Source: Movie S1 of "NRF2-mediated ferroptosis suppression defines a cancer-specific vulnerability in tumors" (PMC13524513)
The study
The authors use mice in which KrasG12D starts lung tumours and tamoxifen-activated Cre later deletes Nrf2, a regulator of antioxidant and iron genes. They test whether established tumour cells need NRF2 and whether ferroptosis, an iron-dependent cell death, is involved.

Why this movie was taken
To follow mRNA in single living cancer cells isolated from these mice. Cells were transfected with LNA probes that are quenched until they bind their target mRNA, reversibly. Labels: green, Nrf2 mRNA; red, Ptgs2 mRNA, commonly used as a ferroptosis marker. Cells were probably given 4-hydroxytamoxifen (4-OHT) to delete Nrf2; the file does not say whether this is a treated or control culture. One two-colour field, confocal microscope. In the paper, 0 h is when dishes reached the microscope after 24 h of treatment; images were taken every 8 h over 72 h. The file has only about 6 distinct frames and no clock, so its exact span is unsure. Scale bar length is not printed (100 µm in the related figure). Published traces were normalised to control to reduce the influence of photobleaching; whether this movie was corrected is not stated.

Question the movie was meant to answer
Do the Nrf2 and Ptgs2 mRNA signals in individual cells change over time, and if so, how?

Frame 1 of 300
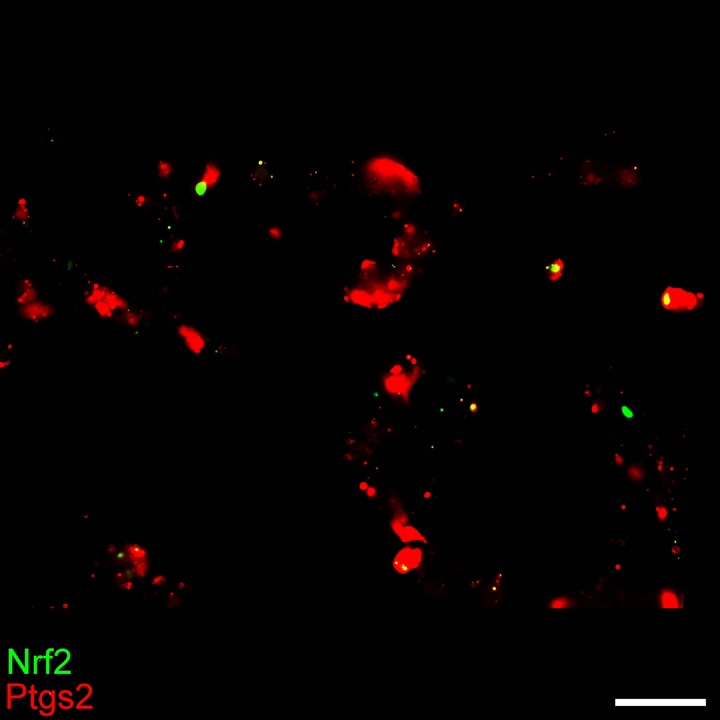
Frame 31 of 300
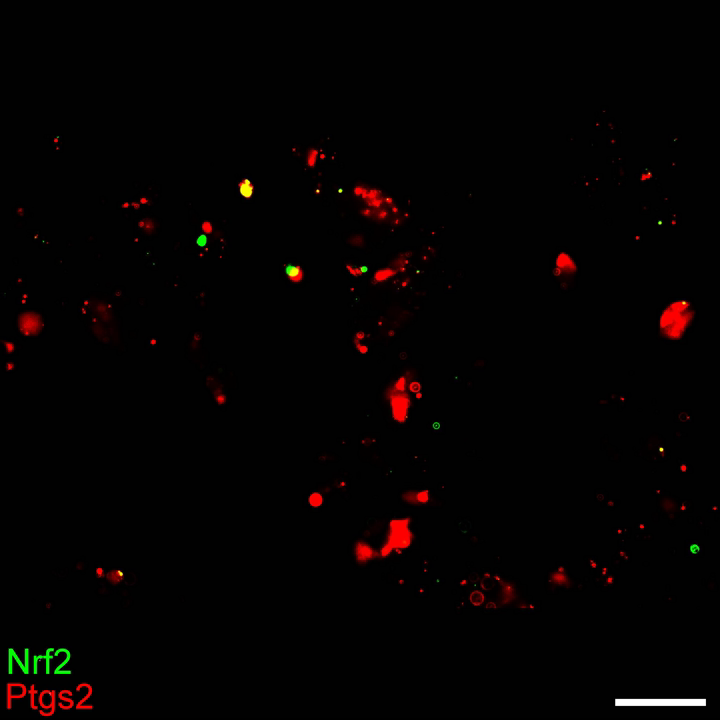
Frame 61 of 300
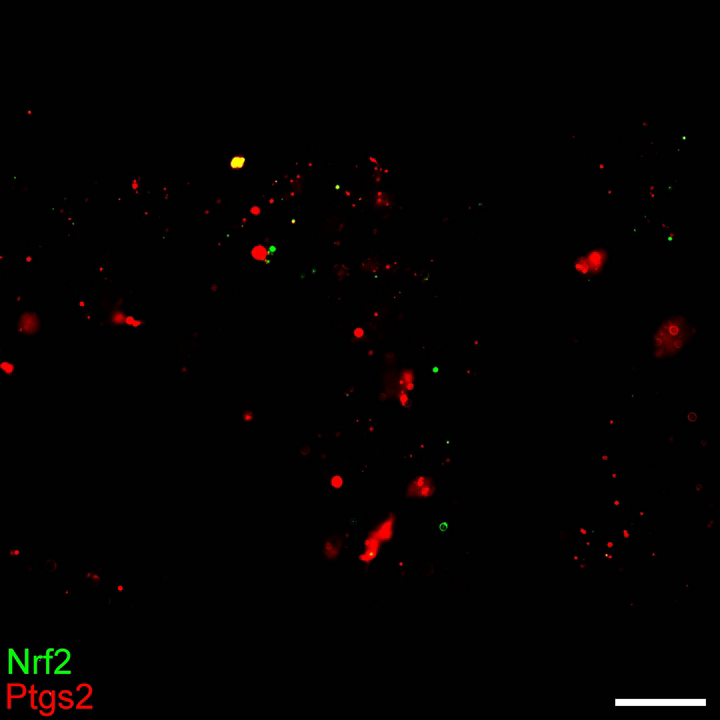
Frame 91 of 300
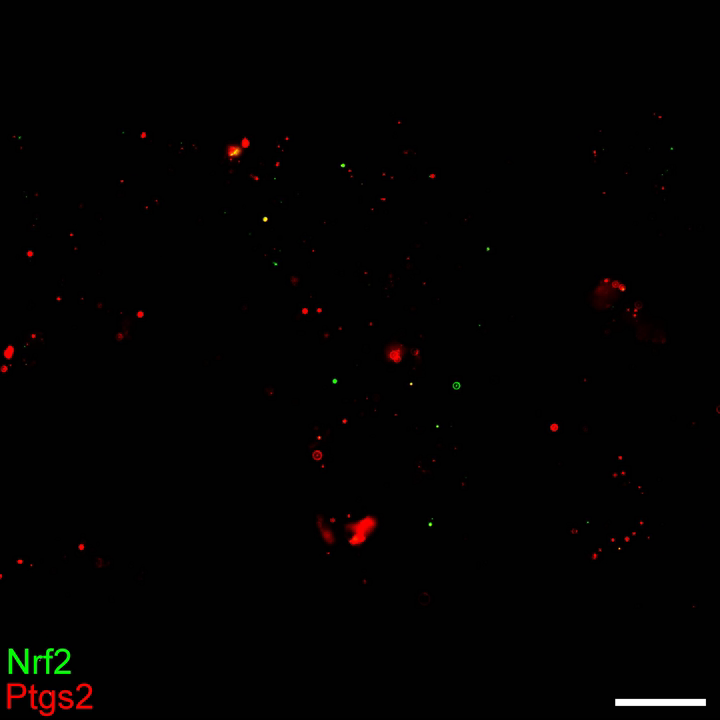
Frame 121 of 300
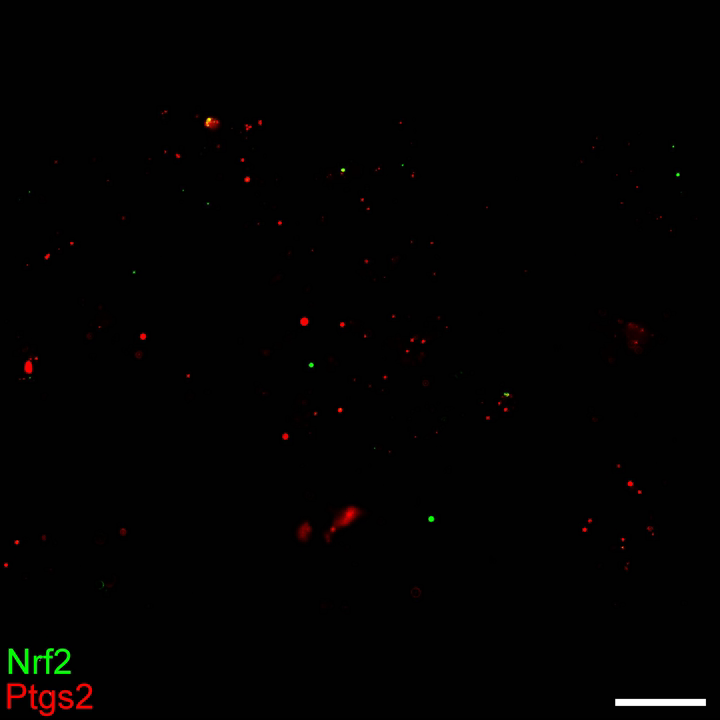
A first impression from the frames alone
Labelled cells may border unlabelled territories that persist through the movie. Seen: at frames 1, 31 and 61 nearly all Ptgs2-positive cells lie in a central column, a right-side strip and left-side groups, with large nearly signal-free areas between them. At frame 271 the faint background shows a smooth, curved-edged area in about the same place as the empty area left of the central column, with mottled cells bending around its border. The background does not describe this geography. Inference: the smooth areas may be compact tumour colonies that take up little probe, in which case the measured cells would be a loose border or stromal population. They may instead be cell-free gaps. Established: in compact epithelial colonies, uptake of particles and complexes can be lower in the interior than at the edge. If the areas are colonies, the Nrf2 and Ptgs2 traces would describe a minority of cells and might miss the recombined tumour cells.

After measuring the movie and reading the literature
Unlabelled patches are probably gaps between cells
The rounded dark areas between the labelled lung tumour cells are real and stay in roughly the same place in this one field, but they look more like cell-free dish under a faint glow than hidden tumour colonies, although no brightfield image exists to prove it.

No brightfield, nuclear or lineage image accompanies these movies, so whether the unlabelled areas contain cells cannot be tested directly. What follows is one field, plus one companion field.

The first reader saw labelled cells bordering large unlabelled areas and suggested compact tumour colonies that escaped the probes. The geography is real. The movie holds ten images; in nine of them the background is clipped to black, so "empty" there means only "no bright probe". In the tenth, a diffuse green glow reveals five smooth, rounded domains beside a textured cell sheet. A mask of that sheet captures more bright Ptgs2 signal than shifted copies in all nine earlier images, at p<0.05 in eight (frame 1: 56% against 20%). The split is not clean: mid-movie some labelled objects lie in the smooth areas, and at frame 181 they cover more of it than of the sheet.

The pixels favour gaps over colonies. One light field predicts the five smooth regions to within 15%, while four of four cell patches lie below it. In the companion movie, three of four cell patches also lie clearly below; the fourth does not. At matched brightness, smooth blocks have less green texture and much less Ptgs2-channel signal than the sheet in four of four bins. Stretched images show no cell outlines in the smooth domains.

Several measurements go the other way or decide nothing. The right-hand smooth region scores 0.85, close to cell patches at 0.82. Uncorrected texture overlaps for two of five domains. The green edge is missing on half of the small circle, and the right domain has a rim but almost no net step. Low Ptgs2-channel signal is also what untransfected cells could show. I therefore put cell-free gaps at about 75% and colonies at roughly one in eight. The rounded edges could come from tension in the sheet, but that mechanism is untested, as is the cause of the late glow.

The source text and legends read do not discuss these areas; Fig. 6B could not be opened. The nearest opened paper, PMC9194857, shows higher nanoparticle uptake at colony edges, which makes the colony idea plausible, but its interiors are proven to hold cells. Nothing new is left here beyond a question for brightfield.

A practical caution remains: eight cells per probe pair were tracked, and the movies do not show what those cells are. This is a limit of the assay, not a finding.

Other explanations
Compact colonies with poor probe uptake (about 13%). For: rounded outlines, sharp rims, low red if untransfected, and a published edge-over-centre uptake bias. Against: no cell outlines, low texture at matched brightness in 4 of 4 bins, and one common background field. The published bias is graded and does not predict nearly blank interiors.
Thin spread unlabelled cells or matrix (about 9%). For: could lie below compressed contrast. Against: sharp raised-looking rims.
Fluid domes, cysts or bubbles (about 3%). For: the closed circle with bright and dark rim. Against: the large left domain runs to the edge of the lit field.
Display or compression artefact alone: not supported for the borders, because they show in red and green, match earlier label positions and vanish in 2 of 2 null circles; display clipping does explain why they appear only at 271. Cause of the late glow (offset, stray light, free dye, acquisition change) is untested. Matched red puncta do not brighten from 241 to 271 (median 1.02, n=7; mmc3 0.96, n=11), which speaks against pure rescaling, on few spots.

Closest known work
PMC9194857 (opened): melanoma colonies in stencils take up more nanoparticles at the periphery than at the centre. Same: uptake depends on position. Different: nuclei prove interior cells, uptake is graded, colonies are 0.8-1.2 mm. Nothing in these movies adds to it: interior cells are not shown here.
Not opened, abstract openings only: PMC6414636 (primary lung cancer cultures enriching mesenchymal cells); PMC13404738 (gap closure in monolayers); PMC9209437 (LNA/DNA single-cell biosensor).

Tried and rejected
Borders as compression artefact: not supported (2 of 2 null circles flat). Whole-image rescaling as cause of the glow: not supported, few spots. Uncorrected green texture: inconclusive, 2 of 5 smooth domains overlap the sheet; replaced by the brightness-matched test. Global drift estimates were unstable because cells move, so not used. Colony-uptake and neighbourhood searches gave one close paper.

